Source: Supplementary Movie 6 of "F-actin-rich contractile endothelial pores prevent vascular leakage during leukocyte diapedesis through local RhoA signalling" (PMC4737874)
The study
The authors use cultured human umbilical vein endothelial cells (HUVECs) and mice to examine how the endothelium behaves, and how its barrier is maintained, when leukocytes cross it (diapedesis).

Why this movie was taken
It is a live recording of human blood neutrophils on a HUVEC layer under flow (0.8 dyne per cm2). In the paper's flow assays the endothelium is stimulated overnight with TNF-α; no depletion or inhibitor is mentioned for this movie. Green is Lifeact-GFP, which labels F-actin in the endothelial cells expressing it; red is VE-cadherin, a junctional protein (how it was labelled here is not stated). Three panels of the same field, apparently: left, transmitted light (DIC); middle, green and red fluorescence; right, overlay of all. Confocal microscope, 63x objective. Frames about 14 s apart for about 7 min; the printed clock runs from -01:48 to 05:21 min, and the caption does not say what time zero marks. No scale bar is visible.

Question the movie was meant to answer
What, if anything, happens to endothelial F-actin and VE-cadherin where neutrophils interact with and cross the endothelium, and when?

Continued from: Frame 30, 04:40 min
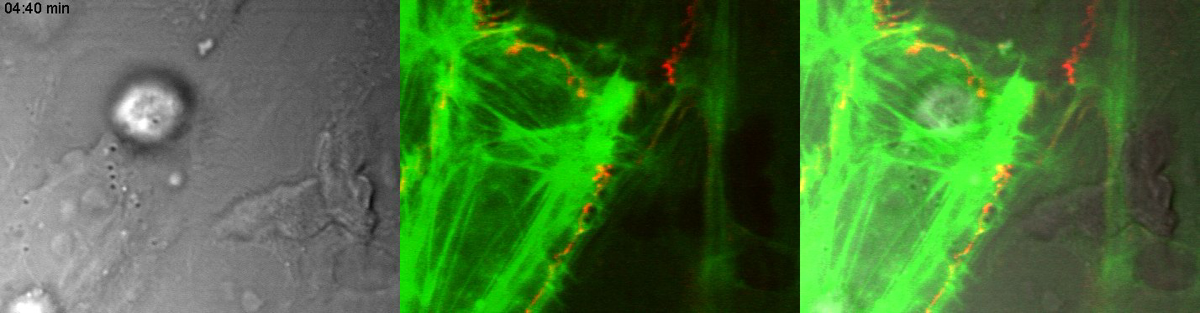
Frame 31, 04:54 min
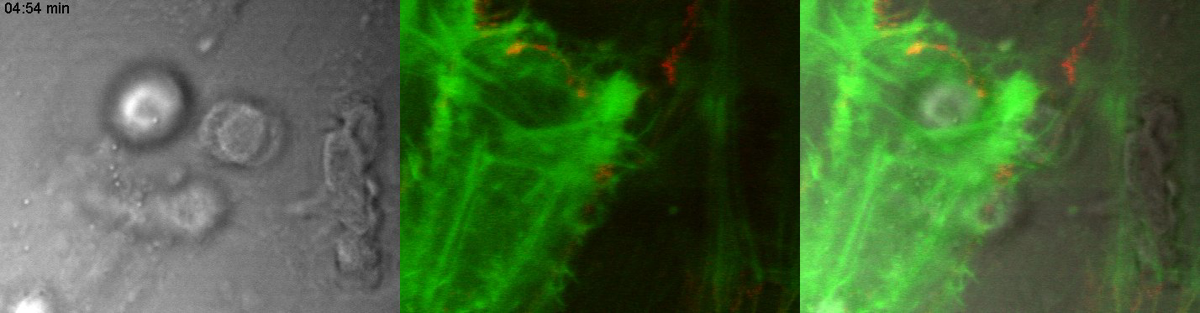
Two more neutrophils have been captured from flow within about 13 s. One lies just beyond the sealed corner, granular with a thin rim that may be early spreading. The other, blurred, lies over the bright cell's border below the corner. Both are probably luminal, with no new pore or actin ring beneath them. Arrest near this border could reflect local adhesion molecules, but two landings cannot show a preference.

The crossed neutrophil has drawn its broad rear past the stress-fibre bundle and the VE-cadherin line beside it, leaving only a thin tail behind. It now forms a narrow, ruffled cell lying alongside the bundle, which probably guides or confines it, and its cleared patch in Lifeact lies along the bundle's far side. It has therefore left the dim neighbour for the next endothelial cell.

The luminal neutrophil that moved at 04:40 stays round and is almost stationary again, which weakens the reading of early crawling.

The corner remains actin-filled. Stress fibres and VE-cadherin dim widely and blur, which fits defocus, so junction repair cannot be judged here.

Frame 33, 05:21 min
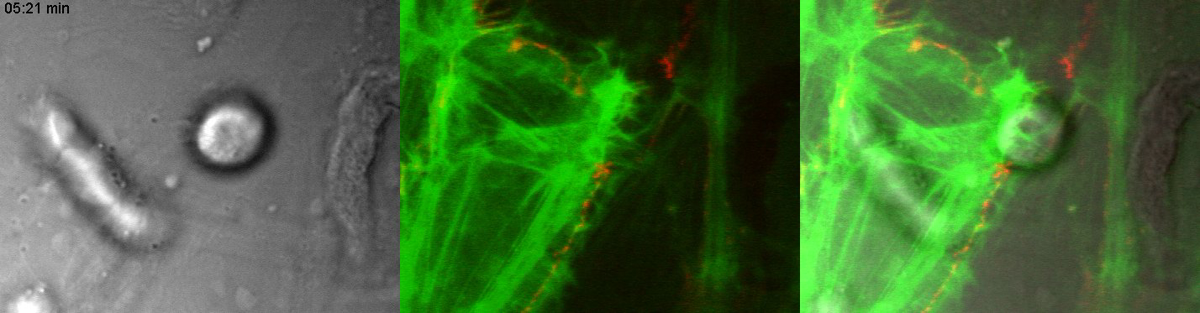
The sealed corner still holds while luminal neutrophils begin another round of behaviour. The cell blurred over the bright cell's border stretches into a refractile crescent by 05:07, then a longer, constricted body by 05:21, moving away from the border. Stress fibres run uninterrupted under it, so it is probably crawling luminally. Only one round neutrophil now lies beside the corner, close to where the newcomer had landed: either the newcomer stayed and the earlier arrival detached, or the earlier one rolled or crawled there; I cannot tell which.

The crossed neutrophil moves on beneath the third endothelial cell, broadening into a flat, curved sheet with a matching dark area in Lifeact. Behind it, the stress-fibre bundle and the dotted VE-cadherin line are continuous, and Lifeact has returned in the dim neighbour, so that footprint was reversible too.

With focus restored, VE-cadherin forms a nearly continuous line below the corner, but still does not clearly bridge the spiky actin patch. Signal at the corner is only about a quarter of that on a neighbouring border, against roughly three quarters or more before the crossing. The actin enrichment there has declined but not vanished. Over three minutes after closure, actin has sealed the passage before visible junction rebuilding there; leakage itself is not measured.

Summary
TNF-α-type endothelium captures neutrophils from flow, lets some cross at cell borders, and must reseal behind them. Here several neutrophils arrested, but only one visibly crossed. It polarized by -00:14 and reached a multicellular corner. Small gaps appeared there at about -00:01, so the clock's unexplained zero roughly matches the first opening, and they became two pores separated by a Lifeact-rich bridge by 00:40. Between 00:53 and 01:06 its refractile luminal body disappeared as a flat body spread underneath. The pores shrank around the tail by 01:20, the bright cell's tip let go of the corner and pulled back (01:33–01:47), and F-actin then filled the slit by 02:00; no hole remained at 02:27, and the spiky edge moved outward again. Beneath the bright cell, the neutrophil displaced basal actin, which returned as it left (03:20–03:34). It passed under the border from about 02:40, cleared a second footprint in the dim neighbour, then passed under a second VE-cadherin border into a third cell's territory (04:27–04:54). The first neutrophil stayed luminal for over five minutes, was displaced as the other crossed beside it, and detached by 04:00. Later arrivals stayed round, shifted, left or, at the end, crawled on the luminal side.

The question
The movie answers it for this one crossing. F-actin bordered the pores while they were open (00:26–01:20), strongly on the bright cell's side and weakly along a strand on the lower pore's outer side, then filled them once most of the neutrophil had passed (01:33–02:27). Lifeact at the corner then reached about 1.5 times that in a distant bright region, from about equal before, and partly declined by 05:21. This fits active closure, though the tip's recoil may have helped; contractility and leakage were not measured.

VE-cadherin was present at the corner before crossing, as dots and a patch at roughly 70–90% of a neighbouring border's signal. It was interrupted as the pores opened, retained at their ends, left partly on the neighbour's side as the tip withdrew, and fell to about a quarter from 02:27 onward, with no clear bridge by 05:21. So displacement was accompanied by lasting local loss, and actin closed the hole before VE-cadherin returned. By contrast, passage under the later two borders opened no visible pore. Focus shifts and a single crossing limit the answer.

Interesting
First, one neutrophil opened two pores (00:40–01:20). They may be two paracellular gaps beside a retained attachment, or the lower may perforate the bright cell's margin, since a faint VE-cadherin strand runs along its outer side. The pores are clear; the route is uncertain. A membrane marker, mosaic labelling of both neighbours and fast z-stacks could decide.

Second, the neutrophil left moving Lifeact-poor footprints in three cells in turn; in the first two, actin had returned within a few frames. Basal fibres may be pushed aside, or locally disassembled and rebuilt. I am fairly confident of reversibility, not of mechanism. Photoactivatable actin, with paxillin to follow adhesions, would distinguish these.

Third, the corner first recoiled and then advanced with dense actin and spikes for about three minutes. In other work, actin-driven ventral lamellipodia close such pores and accompany restored VE-cadherin adhesion (PMC12053001); here the protrusions came without that restoration in the time recorded. They may prepare overlap for a new junction, which is a guess. Inhibiting Arp2/3 or Rac after closure, while tracking dextran leakage and VE-cadherin for longer, would test it.

